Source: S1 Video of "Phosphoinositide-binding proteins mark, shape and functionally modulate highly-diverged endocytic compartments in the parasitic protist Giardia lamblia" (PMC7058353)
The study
The authors examine PIP lipids, the proteins that bind them and clathrin assemblies in the parasite Giardia lamblia, and test what they do in fluid-phase uptake through peripheral vacuoles. One tool is neomycin, a cationic antibiotic that binds the headgroups of PIPs, mainly PI(4,5)P2.

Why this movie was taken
It is the 0 mM condition of a four-movie neomycin dose series (0, 2, 7.2 and 15 mM). Non-transgenic WB trophozoites (the flagellated, dividing stage) were kept for 50 minutes at 37°C without neomycin, then filmed. Single greyscale panel, transmitted light (it looks like DIC, though the caption does not say); no fluorescent marker. The printed clock runs from 14:45:22 to 14:46:19, about 57 s over 14 frames, roughly 4 to 5 s apart if evenly spaced. The scale label at bottom left reads 17.9 µm.

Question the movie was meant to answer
What is the state of the cells in this condition, and do the cells or their parts move, and how, over about a minute?

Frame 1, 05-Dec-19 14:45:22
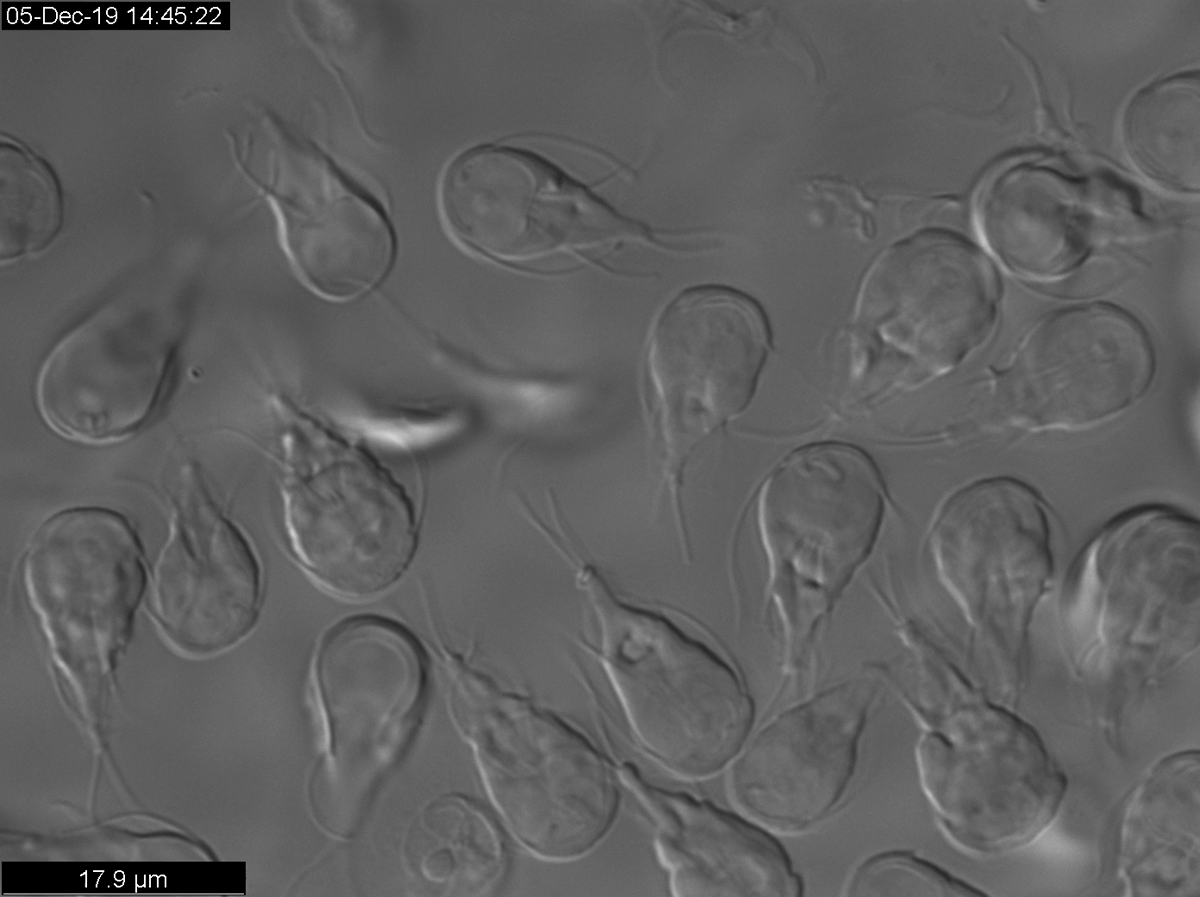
These are Giardia trophozoites, teardrop-shaped cells with a broad anterior and a tapering tail. From other work, each carries four pairs of flagella, whose axonemes run partly through the cytoplasm, and a ventral disc, a microtubule-based suction plate that grips the gut wall or glass. Just under the plasma membrane lie peripheral vacuoles, which take up fluid from outside. PIP lipids and the proteins that bind them, together with static clathrin assemblies, are thought to organise this uptake. Neomycin would mask PIP headgroups; these cells received none, so they set the baseline for shape and movement in the dose series.

After 50 minutes at 37°C, most cells look intact: they keep smooth, rounded fronts, drawn-out tails and long free flagella. Several lie flat, with the rounded disc region visible at the front, so they are probably attached or resting on the glass. Others are tilted or edge-on and out of focus, perhaps swimming or loosely held. A few have rough, knobbly surfaces, and one small round cell near the lower edge contains vesicle-like bodies; it may be unhealthy, or differentiating. Peripheral vacuoles are too small to resolve here, and a single frame cannot show whether the flagella are beating.

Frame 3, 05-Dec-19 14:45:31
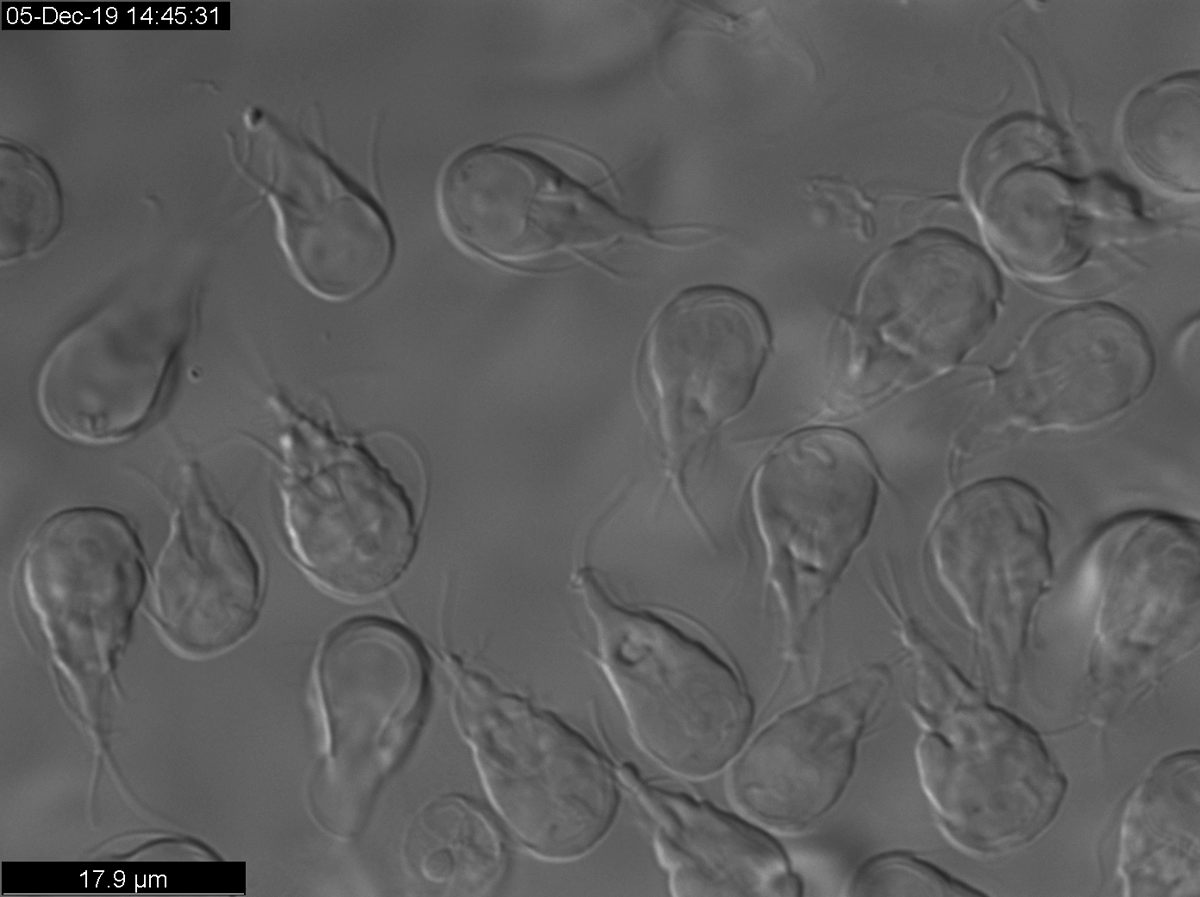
The population is alive and motile, split between anchored cells and free swimmers. Most trophozoites keep their bodies in place to within about 0.2 µm while their free flagella take new positions in each frame, so the flagella are probably beating and something holds the cells, probably ventral-disc suction. The beat itself cannot be followed: in other work the ventral flagella cycle about 9 times a second (PMC3150270), far faster than this sampling.

The two blurred cells mid-field were gone within about 4 s, supporting the earlier guess that they were swimming above the glass. A second trophozoite, whose rounded front already overlapped the tilted cell at upper right at 14:45:22, slid about 2.5 µm off it by 14:45:26 and then stayed, so it may be pausing there or loosely held.

One flat cell right of centre moved about 1 µm toward its own front, so it may be gliding or only loosely held. The cell above and to its right swung its tail sharply aside while its front stayed put. This fits tail flexion, which other work tentatively links to the caudal flagella (PMC3150270), though a passive push is possible: another cell's front came up close ahead of it in the same frames.

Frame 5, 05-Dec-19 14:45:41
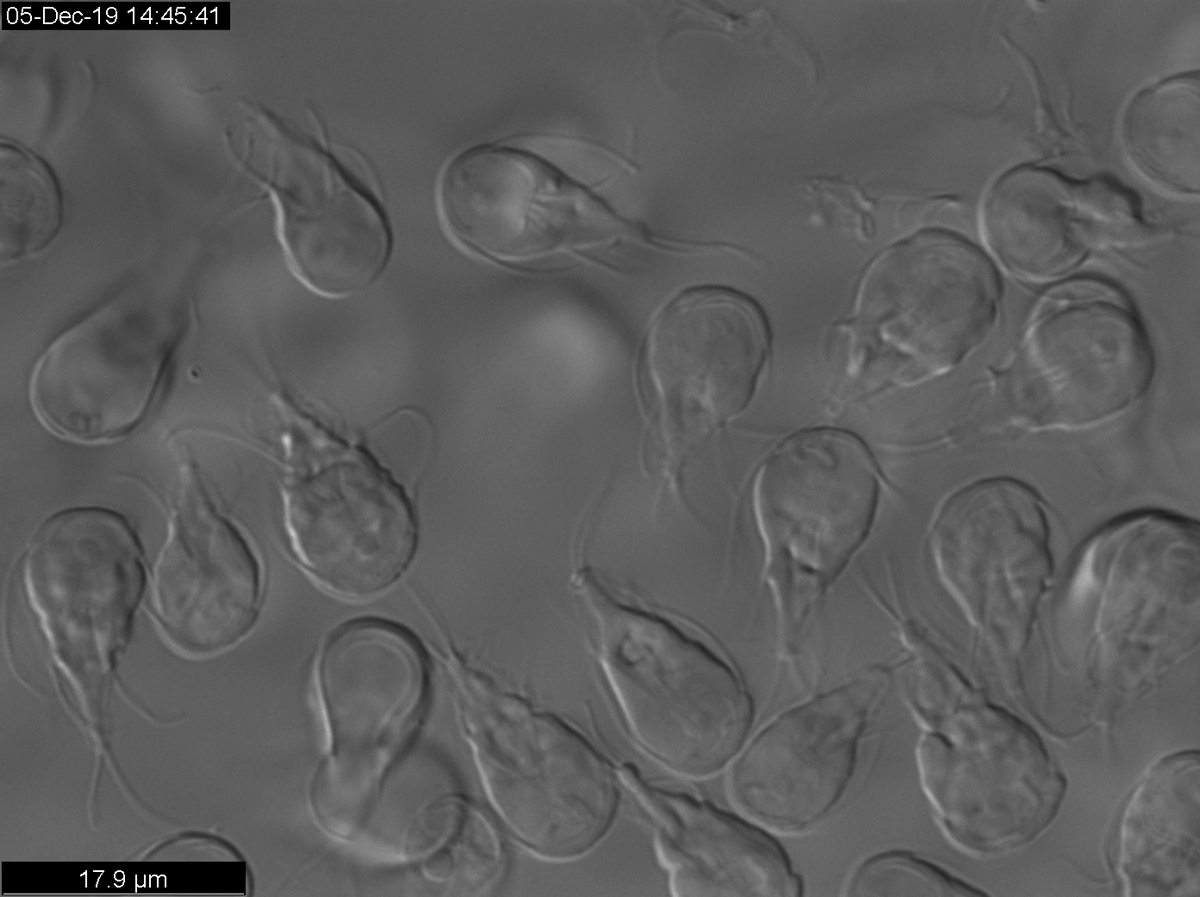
Attachment and swimming continue side by side, and swimmers pass close to the attached layer without settling. The trophozoite overlapping the tilted cell at upper right had left by 14:45:36, after at least 9 s, so it was pausing rather than attaching. A blurred body then lay between that cell and the flat cell just below, and by 14:45:41 a rounded front overlaps the flat cell, probably in passing; it could be the same swimmer moving on. Another blurred body lies over the small round cell at a different height.

That flat cell is the one whose tail had swung aside. By 14:45:36 its tail had swung back into line, and it stayed there while the disc end kept its place. A reversible bend behind a fixed front supports caudal flexion, though contact with a swimmer could also push it. The neighbour that advanced about 1 µm has now stopped, which argues against steady gliding. At the right edge, a cell came flatter into focus and then tilted back, suggesting a loose hold or tether.

On the elongated cell just below centre, the pair leaving the tail tip, probably the caudal flagella, swings from one side to the other and back between 14:45:31 and 14:45:41 while the body stays fixed, so trailing flagella can be active on an anchored cell.

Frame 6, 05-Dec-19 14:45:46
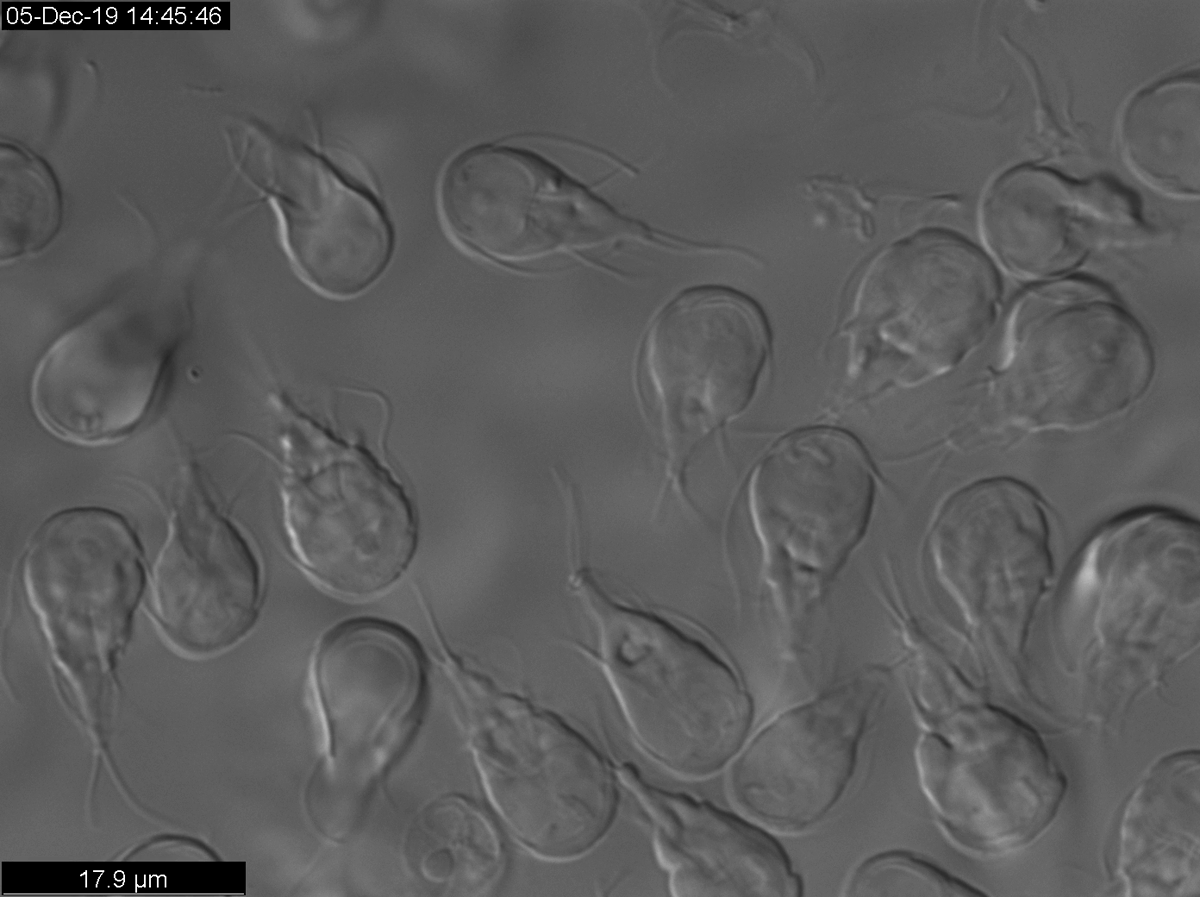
Swimming trophozoites keep clearing the layer above while the attached cells stay put. Within about 5 s the blurred body over the small round cell has left, exposing its vesicle-like contents again, and the out-of-focus shapes in the open mid-field are gone; another blurred cell appears at the top edge. The second front at upper right, which I thought was passing, still overlaps the flat cell and has shifted only slightly, so it may be held there by contact or loose attachment.

The knobbly cell left of centre is clearly alive: its body stays fixed while a free flagellum on one side changes from a rounded loop to a sharp hook, and one on the other side is also repositioned. That is consistent with active bending by axonemal dynein, though drag from passing swimmers could contribute. Rough surface alone is therefore not a sign of death. The other anchored cells barely move, consistent with sustained disc attachment.

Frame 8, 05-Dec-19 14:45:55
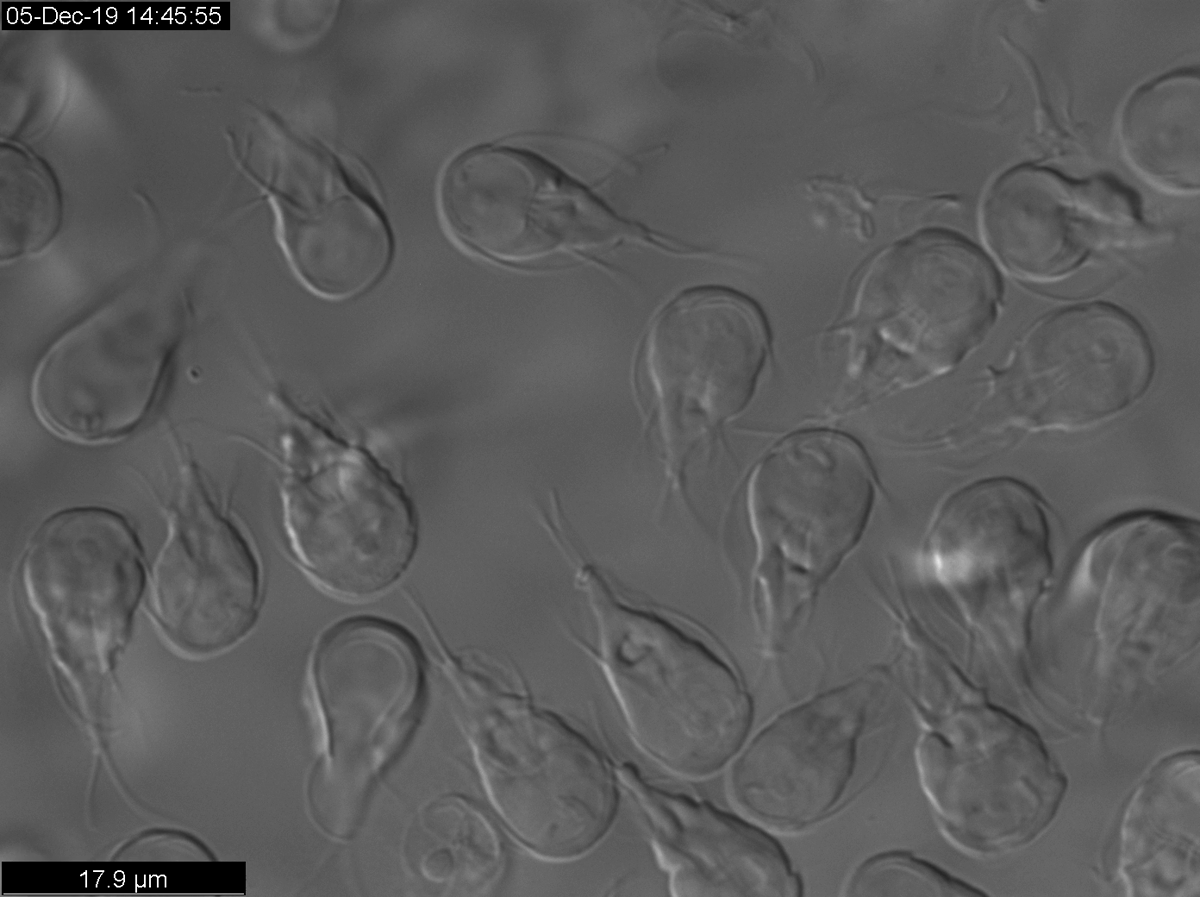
Attachment holds through another 9 s, and the flagella on the anchored cells do not all move alike. The knobbly cell's body stays fixed while one side flagellum goes from a sharp hook to lying along its flank by 14:45:50, and the opposite one straightens and then curves again. On the horizontal flat cell near the top, a side flagellum also takes a new position. The long trailing flagella of the lower-left cell keep almost the same curve throughout, but this is not a rule for trailing pairs: on the elongated cell below centre the pair at the tail tip, upright at 14:45:46, has swung to the other side by 14:45:50. Trailing flagella therefore seem to be active on some anchored cells and quiet on others, although sparse sampling could hide a regular beat in the quiet pair.

The second front at upper right left within about 4 s, so its overlap was brief contact rather than lasting attachment; the flat cell beneath never shifted. New blurred bodies now cross the knobbly cell and a cell at right. The flat cell right of centre turns by about 5° as a whole by 14:45:55, and its tail comes into focus, so its hold may be loosening again.

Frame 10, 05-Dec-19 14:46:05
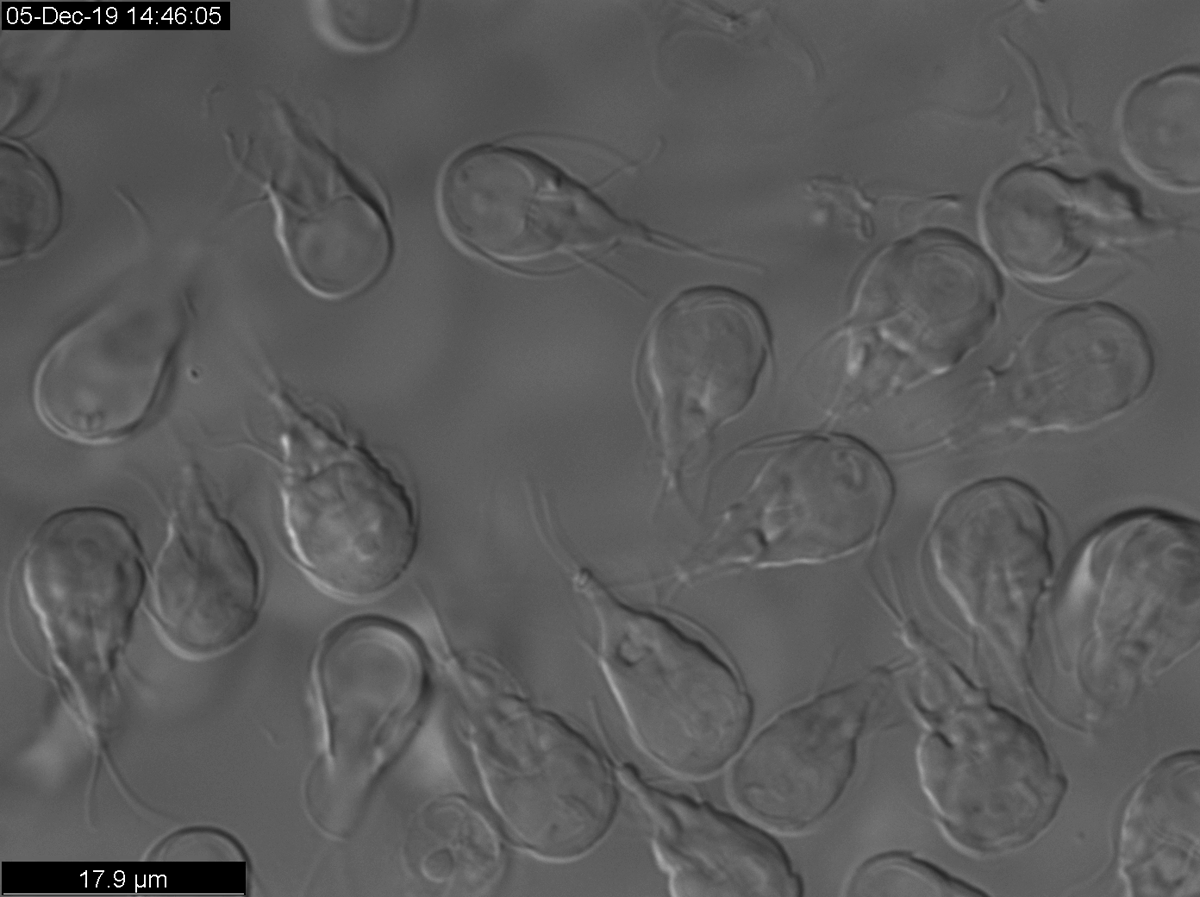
One attached trophozoite pivots while its neighbours hold station, so being held at the surface does not always fix a cell's direction. The flat cell right of centre, the one that earlier slid about 1 µm, turns about 10° by 14:46:00 and a further 35° or so by 14:46:05. Its tail end sweeps about 6 µm while the disc-bearing front shifts only about 2 µm. Because the whole body axis turns, this is rotation rather than the tail flexion seen earlier, and it favours a loose hold over firm suction. Asymmetric flagellar thrust acting on a partly sealed disc is my best guess, since the anterior flagella have been proposed to drive rotation (PMC3150270); a push from a passing swimmer missed between frames is possible.

Swimmers still cross: the bodies over the knobbly cell and the right-hand cell have cleared, and another, seen only as a crescent in mid-field, appears and leaves within seconds. A cell at the lower-left edge shifts about 2.6 µm along the edge, having made a similar move and come back earlier, so it too may be loosely held. Elsewhere bodies stay fixed while side flagella change position.

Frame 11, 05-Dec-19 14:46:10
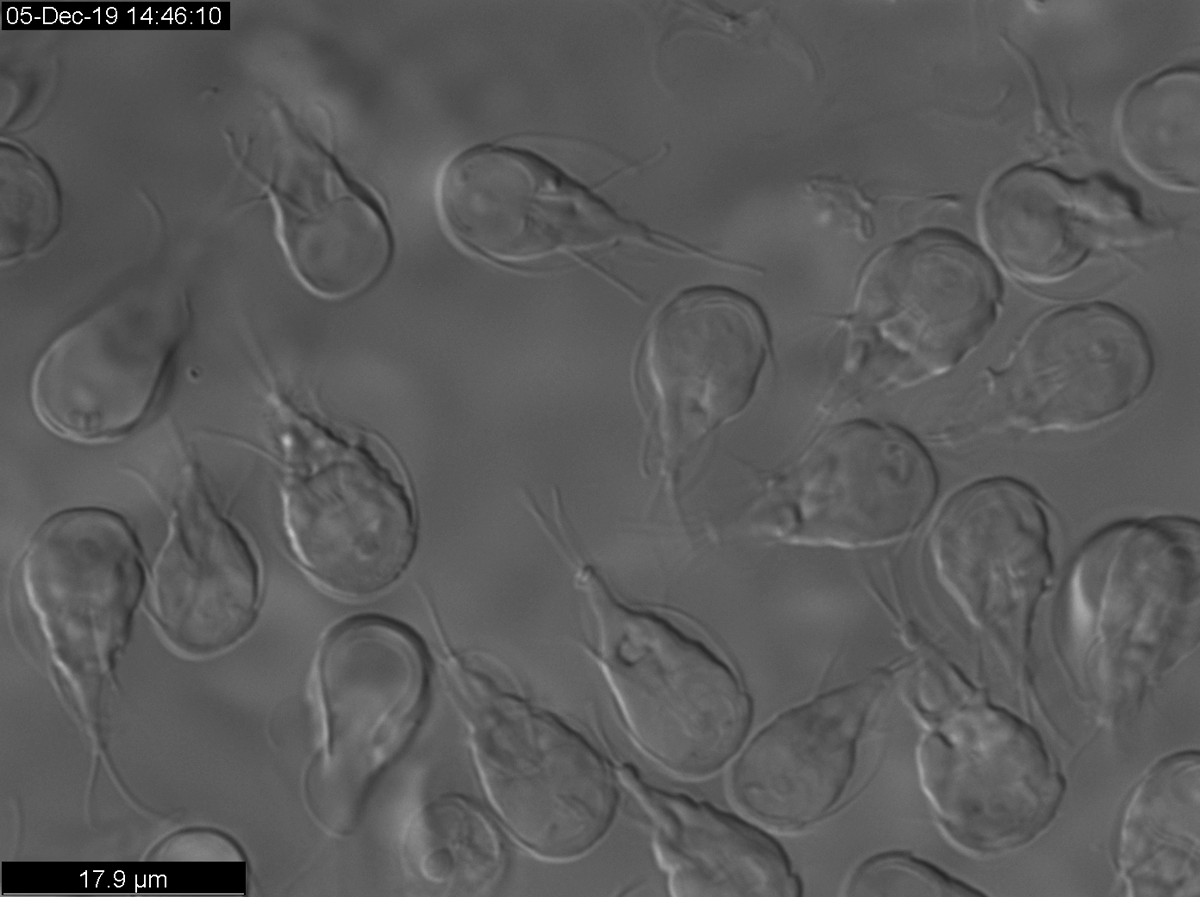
The loosely held trophozoite right of centre has gone from pivoting to travelling. In about 5 s its front moves roughly 3 µm forward, toward the neighbour on its right, while its body turns perhaps another 10° in the same direction as before. It stays in focus, and 3 µm is far short of what a free swimmer covers in that time, so it is probably skimming along the glass with a weak disc seal, driven by its flagella. Other work describes such skimming as a stage of attachment and detachment, and proposes that the ventral flagella drive it (PMC3150270). With its earlier short slide, this suggests intermittent movement rather than a fixed hold. Its tail is now blurred, perhaps lifted or beating.

The cell at the top edge has left, and faint out-of-focus bodies have shifted, so traffic above continues. The large right-edge cell tilts again into a flatter pose close to the one it took briefly at 14:45:36, which fits a loose hold. The knobbly cell's body stays fixed while a side flagellum extends outward and another now follows its opposite flank; the lower-left cell's trailing flagella keep their curve.

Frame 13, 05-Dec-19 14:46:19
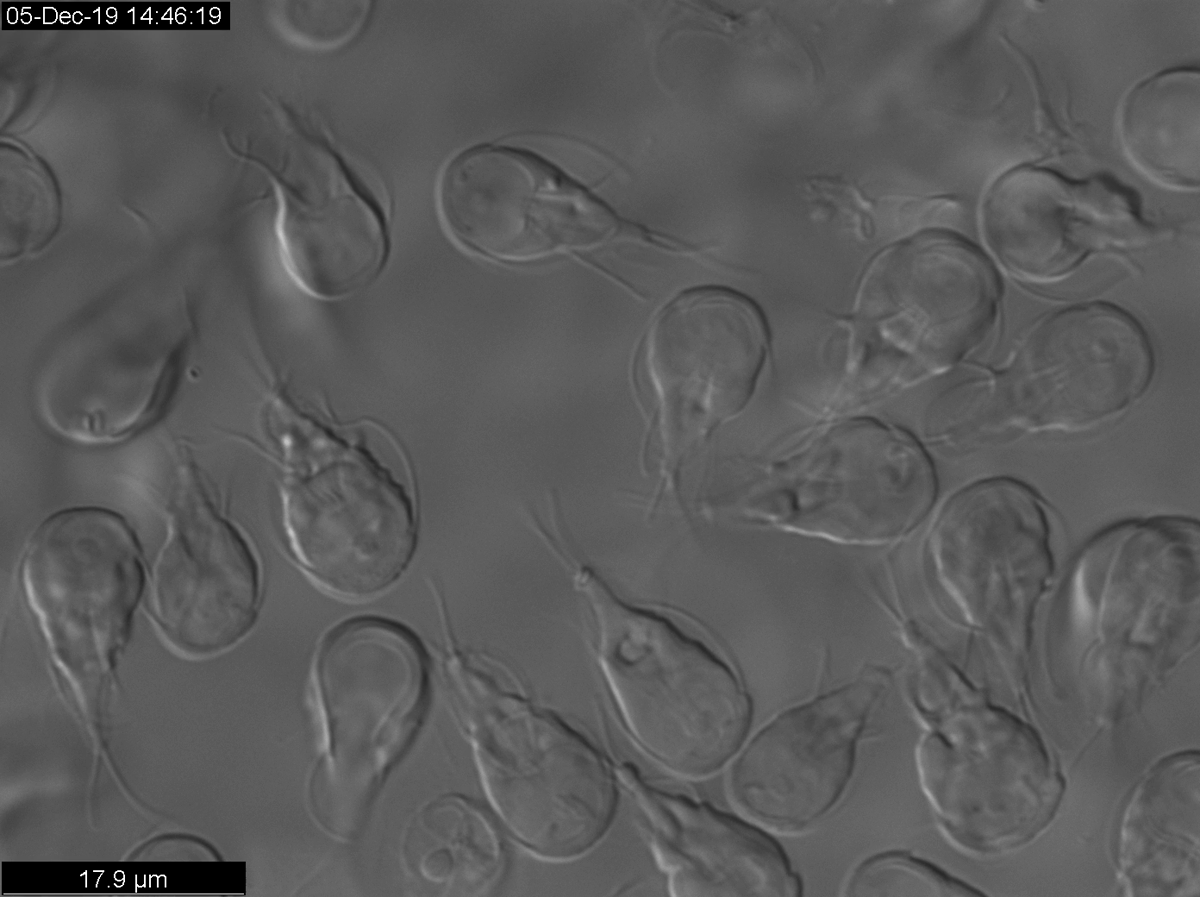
The skimming trophozoite right of centre has stopped travelling. Its front stays where it was, close against the neighbour below and to its right, while its body turns only slightly further, mostly by 14:46:15, and its tail comes back nearer focus. A regained disc seal or obstruction by the neighbour could have stopped it; the frames cannot separate these. The right-edge cell keeps its new pose, and the lower-left edge cell slides back by about 1.7 µm.

The tilted cell at left, which had shifted about 0.5 µm at 14:45:36 and then held, blurs along one flank by 14:46:19 while its front tip moves only about 0.2 µm and its sides about 0.5 µm. It has probably rolled or tilted further rather than travelled. A swimmer had just passed near its tail, making a push plausible, but its own flagella could also do this. A rounded front is again at the top edge, close to where one was seen before, as other blurred bodies come and go.

Most anchored bodies still hold while side flagella bend: the knobbly cell's flank flagellum now bows outward. Over 57 s, this untreated baseline combines sustained attachment, intermittent loose movement and active swimming. It shows viability and motility, but does not test PIP function or vacuolar uptake.

